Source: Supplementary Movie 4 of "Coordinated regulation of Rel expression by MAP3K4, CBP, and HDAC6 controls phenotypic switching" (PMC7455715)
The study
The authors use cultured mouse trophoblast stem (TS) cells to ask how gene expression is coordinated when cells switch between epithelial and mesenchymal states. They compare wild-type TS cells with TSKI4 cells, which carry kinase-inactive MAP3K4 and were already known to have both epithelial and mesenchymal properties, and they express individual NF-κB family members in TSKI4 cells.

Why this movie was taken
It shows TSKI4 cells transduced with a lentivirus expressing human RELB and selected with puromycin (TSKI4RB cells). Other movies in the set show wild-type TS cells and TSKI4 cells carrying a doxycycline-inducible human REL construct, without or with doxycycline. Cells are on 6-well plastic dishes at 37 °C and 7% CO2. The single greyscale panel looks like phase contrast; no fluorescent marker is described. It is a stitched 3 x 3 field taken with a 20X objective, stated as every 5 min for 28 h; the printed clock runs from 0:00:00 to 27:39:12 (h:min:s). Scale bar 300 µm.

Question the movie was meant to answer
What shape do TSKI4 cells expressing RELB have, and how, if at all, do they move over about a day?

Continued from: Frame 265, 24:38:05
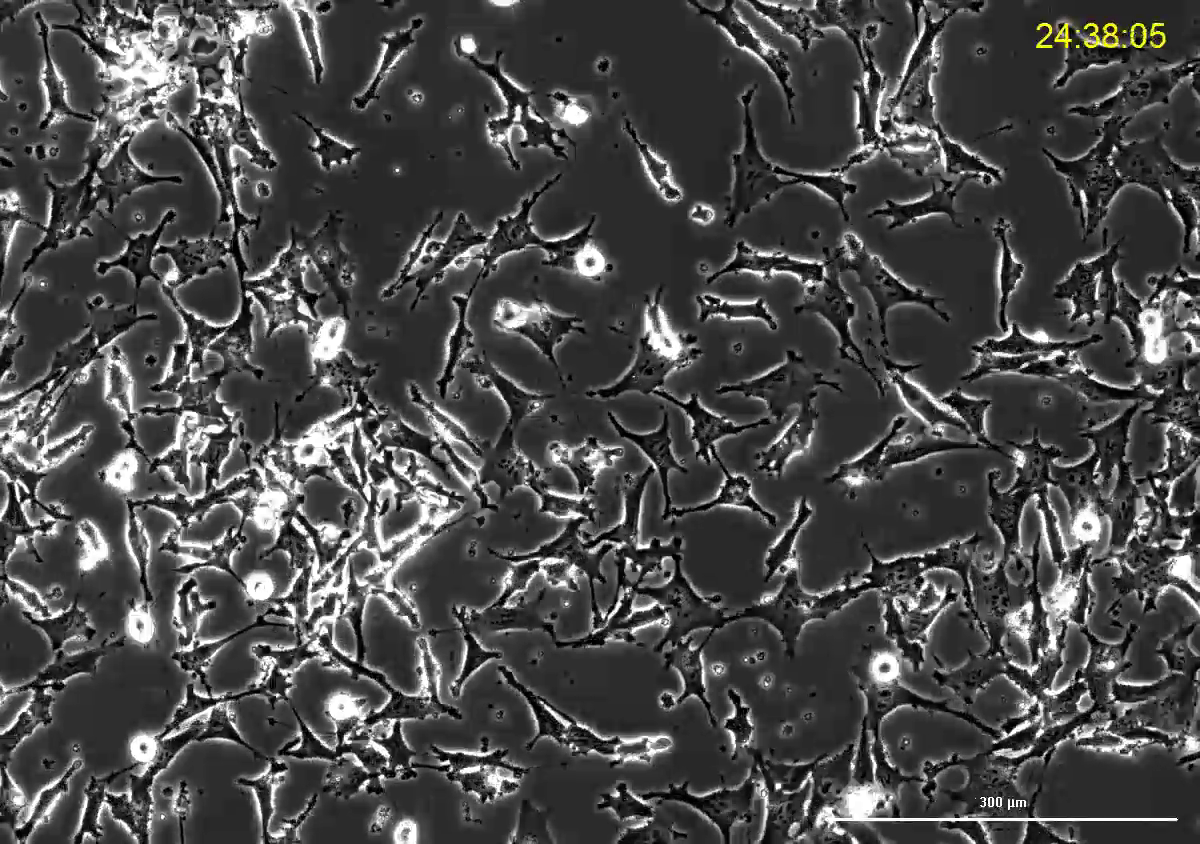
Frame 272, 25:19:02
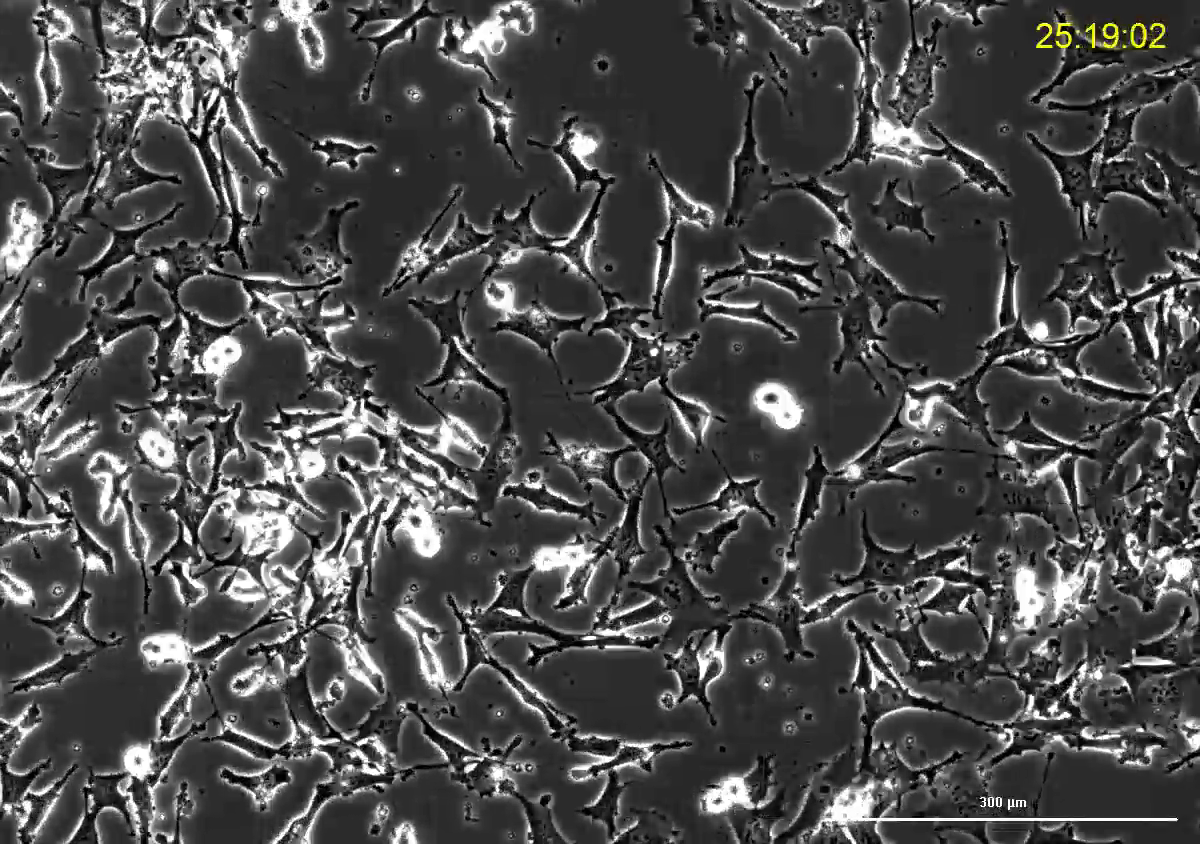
The RELB-expressing cells continue their overlapping divisions, and the whole cycle of rounding, splitting and re-spreading can fit within about 40 minutes. Right of centre, a narrow cell is refractile by 24:44, a ball by 25:01 and a doublet ruffled by 25:13, and pointed processes are returning now. A nearby ball, round by 25:01, has not clearly split: a second ball now lies against it, where a spread stellate cell was still attached at 25:13, so that neighbour has probably rounded within minutes.

At lower left, the ball that had been round since about 21:43 flattens between 24:44 and 24:55 without a visible doublet stage, and a broad, dark, spread cell lies there by 25:01. After three hours this looks more like exit from mitosis without clear division than death, although one daughter could be hidden among its neighbours. A different cell nearby, newly round at about 24:40, divides normally: it is a doublet by 25:07 and ruffled by 25:13. The second long-rounded ball stays round.

The round cells at upper centre and lower right are doublets by 24:44 and have given way to slender, protrusive cells. The left-centre cluster rearranges without tightening, and contacts remain narrow, so cell numbers rise without epithelial cohesion.

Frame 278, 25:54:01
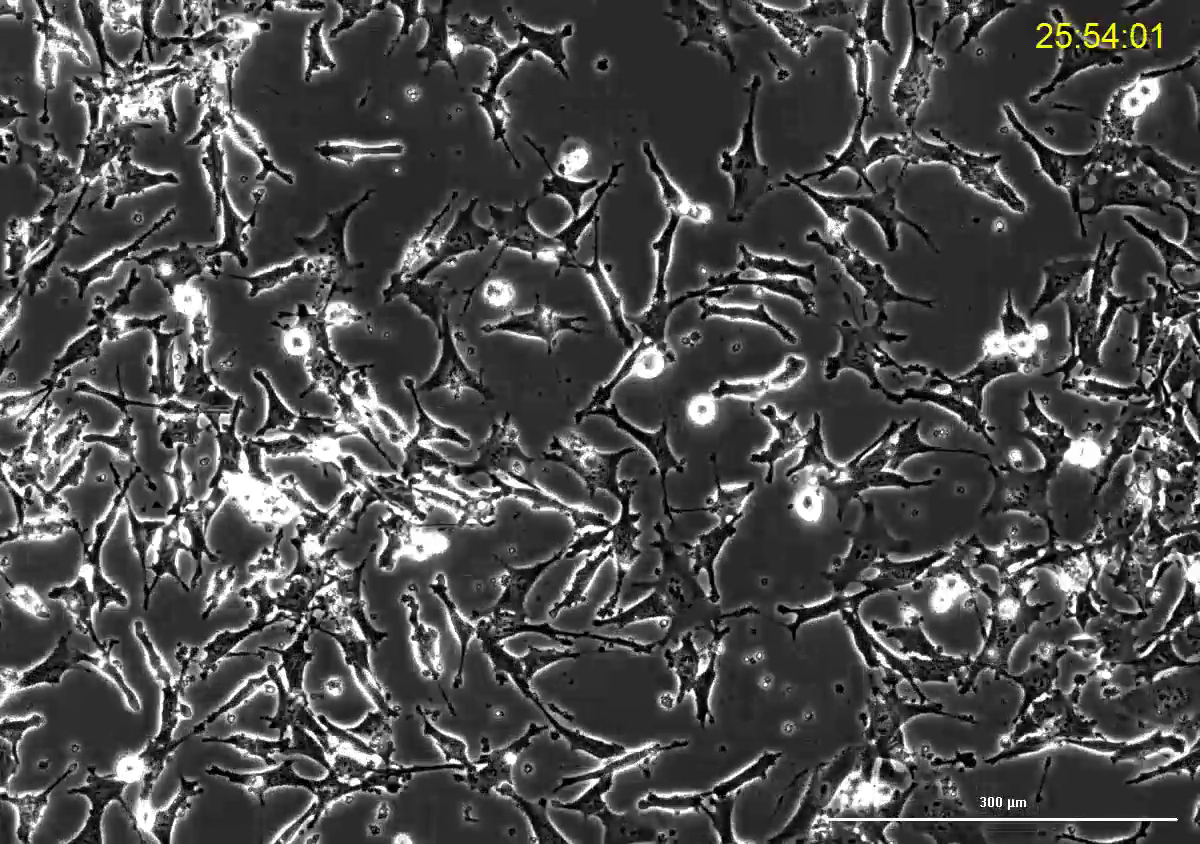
The RELB-expressing cells keep dividing in overlapping groups, and contractile tension visibly repositions some cells as they round. Right of centre, the two adjacent balls divide one after the other: three bodies are present by 25:30, the lower ones ruffle by 25:42 while the upper ball splits, and elongated cells now replace them. Nearby, a ball present by 25:24 is still undivided, whereas at upper right a ball at 25:42 is a doublet now, so the length of mitosis varies.

To the right of the central gap, a long spindle still spans its contacts at 25:42; a bright body lies at its lower end at 25:48, and a ball sits about 80 µm away now. If this is one cell, its adhesion probably failed and it recoiled along a tether.

The left-hand and lower-left doublets re-spread into slender daughters within 20-25 minutes, still without forming a sheet. The remaining lower-left ball, round since about 23:28, still has not divided, so it may be delayed in mitosis, arrested or dying.

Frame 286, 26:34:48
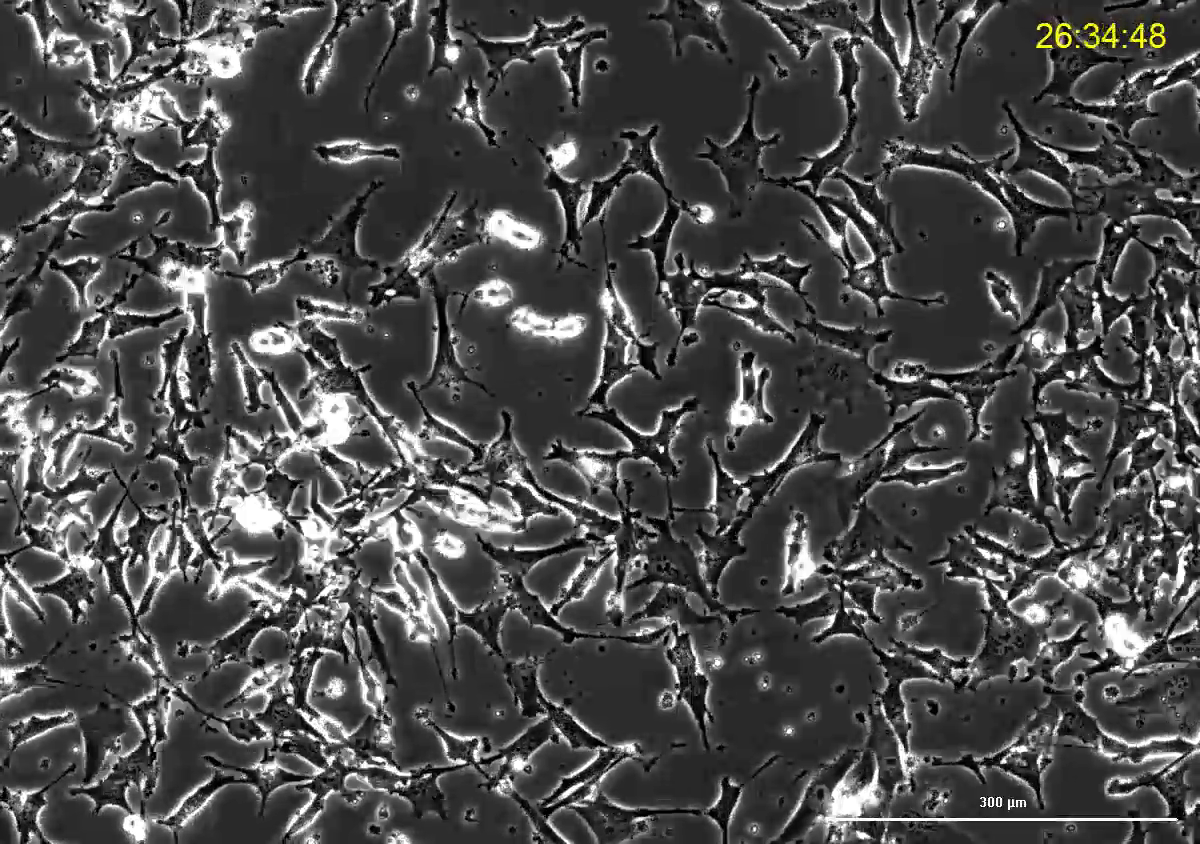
The RELB-expressing cells are still dividing in staggered fashion, and a spread cell can now be followed through almost the whole process. Near the centre, a stellate cell at 25:54 is a ball by 26:05, remains one until 26:17, is a doublet by 26:29 and an elongated, ruffled pair now. Adhesion release thus takes under 12 minutes, and the round phase, when chromosomes are probably aligning, lasts longer.

The ball that probably recoiled along a tether is a doublet by 26:11, ruffled by 26:17 and replaced by slender cells now, so that pull-in was mitotic rounding. The undivided ball nearby is a doublet by 26:05, and two narrow, parallel daughters still meet at one end.

The stubborn lower-left ball, round for nearly three hours, flattens after 26:17: a ruffled spread cell lies in its place by 26:23 and a single, unusually broad, thin cell by 26:29. No doublet stage is visible, so it probably left mitosis without dividing, as in the mitotic slippage known from drug-arrested cells (PMC7098889), though its DNA is not visible. Meanwhile, an isolated upper-left spindle barely moves, so mesenchymal shape still does not guarantee migration, and no epithelial sheet forms.

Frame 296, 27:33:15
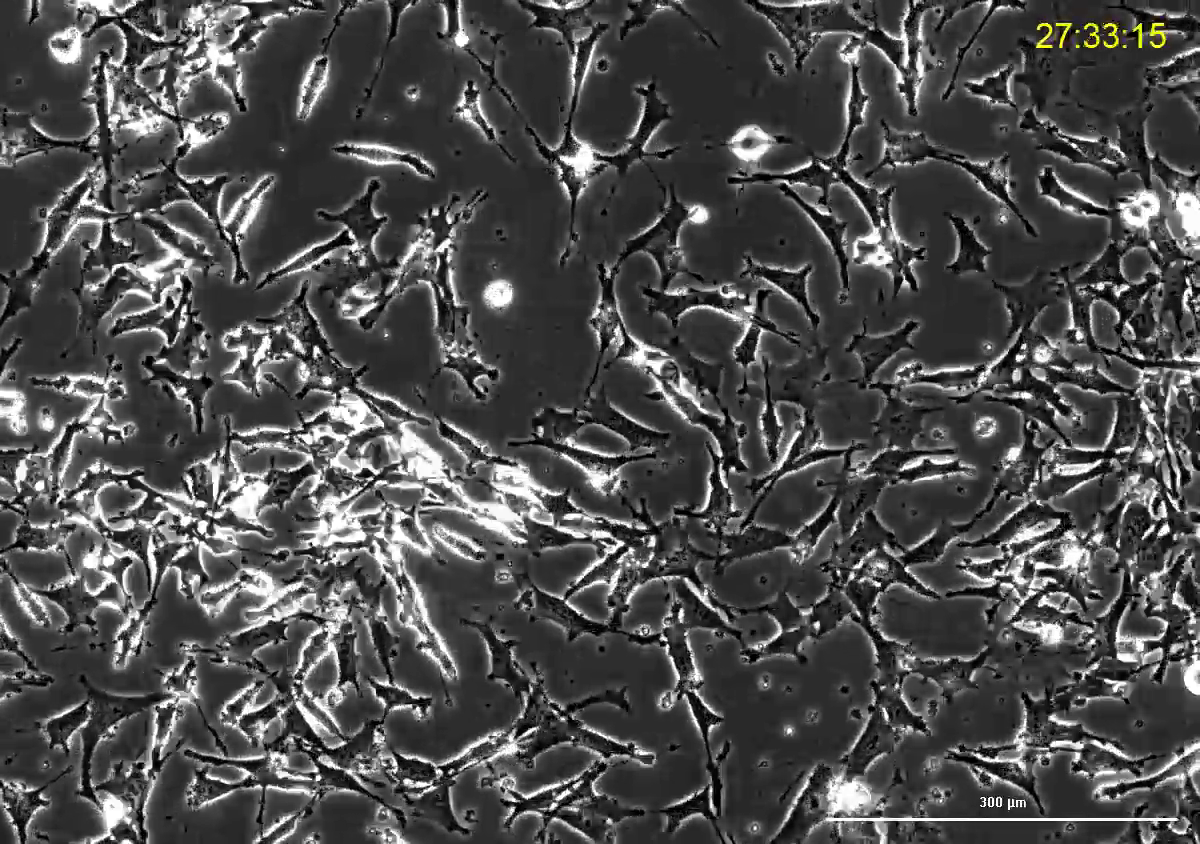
The RELB-expressing cells are still cycling rapidly as the movie nears its end, and division keeps feeding single mesenchymal cells into the gaps. The ruffled pair near the centre stays linked by a thin strand at 26:46; by 26:52 it has parted into daughters roughly 120 µm apart, which settle beside different neighbours. At upper right, a cell round by 26:46 is a doublet by 27:04 and spread by 27:15. Mitotic entry is equally abrupt: the upper stellate cell, still spread at 27:21, is now a ball suspended between thin threads, probably retraction fibres.

Not every round body is mitotic. The granular one near the centre clung to a spread cell for hours and stayed behind when that cell rounded and divided; it has not split in over five hours, so it is most likely a dead or dying cell. Another, left of centre, lengthens into a spindle without a visible split, so it may have re-spread without dividing or already be a daughter. The broad cell formed by the long-rounded ball at lower left stays spread and alone, consistent with exit from mitosis without division.

The isolated upper-left spindle, nearly stationary before, lengthens and shifts about 20-25 µm, suggesting intermittent migration. Crowded left-centre cells align side by side but stay narrow and refractile, with no epithelial sheet.

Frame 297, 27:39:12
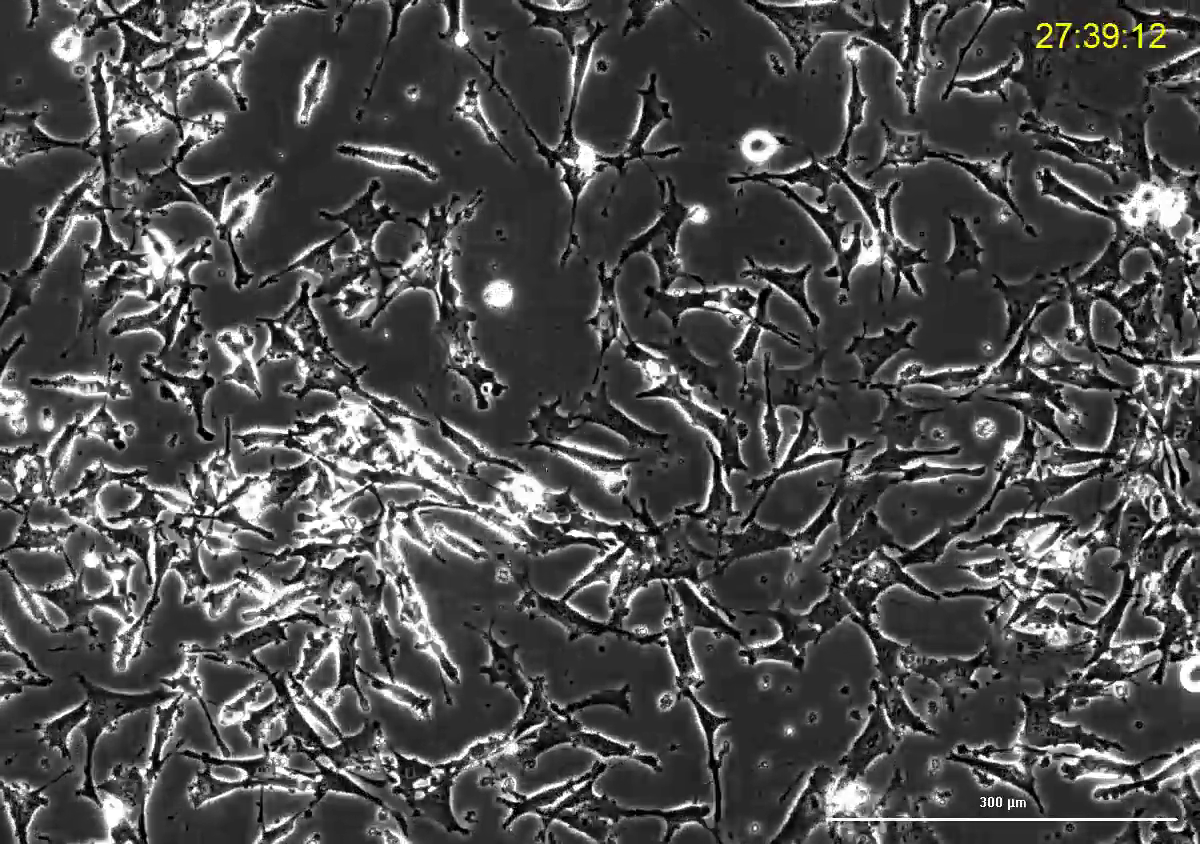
The RELB-expressing cells finish the movie still cycling and still mesenchymal. In these last six minutes the upper stellate cell completes its rounding: the threads that suspended it have largely gone and the ball has shifted a few micrometres, probably as its last retraction fibres let go or thinned. Left of centre, a ragged, ruffled cell draws away from its neighbour and becomes pointed bodies, most likely daughters regaining adhesion. The granular central body stays round and unsplit, as expected of a dead or dying cell.

Across the day, the cells have stayed spindle-shaped or stellate, moving singly and intermittently, with contacts that form and break at narrow tips. Rising numbers crowded and aligned them without producing an epithelial sheet. RELB expression is therefore compatible with a motile mesenchymal state, but attributing that state to RELB needs the TSKI4 control.

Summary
TSKI4 cells expressing RELB spread by pulling on a few small adhesions, which draws them into spindle and stellate forms. At 0:00:00 they lie scattered, touching mainly at their tips. Their processes extend and retract within minutes, while the cell bodies travel intermittently: one cell covers about 60 µm in the first hour and a half, pauses, then glides another 60 µm at about 18 µm/h by 6:57, while others hardly move. Chains and networks form and come apart (10:29-16:25), so contacts probably turn over before they mature; junction proteins are not visible.

Cells divide throughout. They round up within about 12 minutes, usually split within an hour, and daughters soon regain pointed shapes. The number in mitosis rises with the population, most clearly after about 23:00, without a regular rhythm. A few round bodies do not follow this course: two lower-left cells stay round for about three hours and then flatten without a visible split (24:49 and 26:23), and a granular body near the centre persists for over five hours. The area covered by cells rises from about 27% to 43% by 13:55:57 and 59% by 27:39:12. The left-centre cells end crowded, overlapping and partly aligned, but bare gaps remain and no epithelial sheet has formed.

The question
TSKI4 cells expressing RELB are elongated, spindle-shaped or stellate, with tapering processes, and they move mainly as individuals. Movement is uneven: crawling, pausing, brief linking with neighbours, and scattering of some sisters after division. The movie answers shape clearly: 0:00:00, 13:55:57 and 27:39:12 all show mesenchymal forms, sparse or crowded. It answers movement partly: 3:31:22 and 6:57:31 show migration, but only a few cells were followed, and neither average speed nor persistence was established. The companion movies give a useful contrast: wild-type cells stay in smooth-edged colonies, and TSKI4 cells carrying the REL construct without doxycycline stay mostly in compact clusters with jagged edges and a few single spindles. The fuller scattering here fits an effect of RELB, but construct, selection and starting density differ, so this movie alone cannot show that RELB causes it. Invasion was not tested.

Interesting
1. Two cells stayed round for about three hours and then flattened, at least one into a single very broad cell, with no doublet seen. This could be mitotic slippage giving a tetraploid cell. Trophoblast giant cells normally become polyploid differently, by blocking entry into mitosis (PMC2697143). Confidence is moderate for the second cell, low for the first and for how common this is. A histone reporter and DNA-content measurement, with and without RELB, would test it.

2. Division often scatters apparent sisters, sometimes to about 100 µm (22:59, 27:33), though others stay side by side. Mitotic release of adhesions may aid dispersal when junctions are weak. Confidence is moderate for the scattering, low for its importance. Compare the spread of tracked cells with and without a cell-cycle block, while imaging E-cadherin and paxillin.

3. Narrow, refractile spindles pack the left-centre region, while flatter stellate cells persist elsewhere, and single cells change between these forms (10:29, 17:57). This could reflect local density, contractility or uneven RELB expression. Confidence is moderate for the difference, low for its cause. Single-cell RELB staining matched to shape, controlled seeding densities and mild ROCK inhibition would separate these.

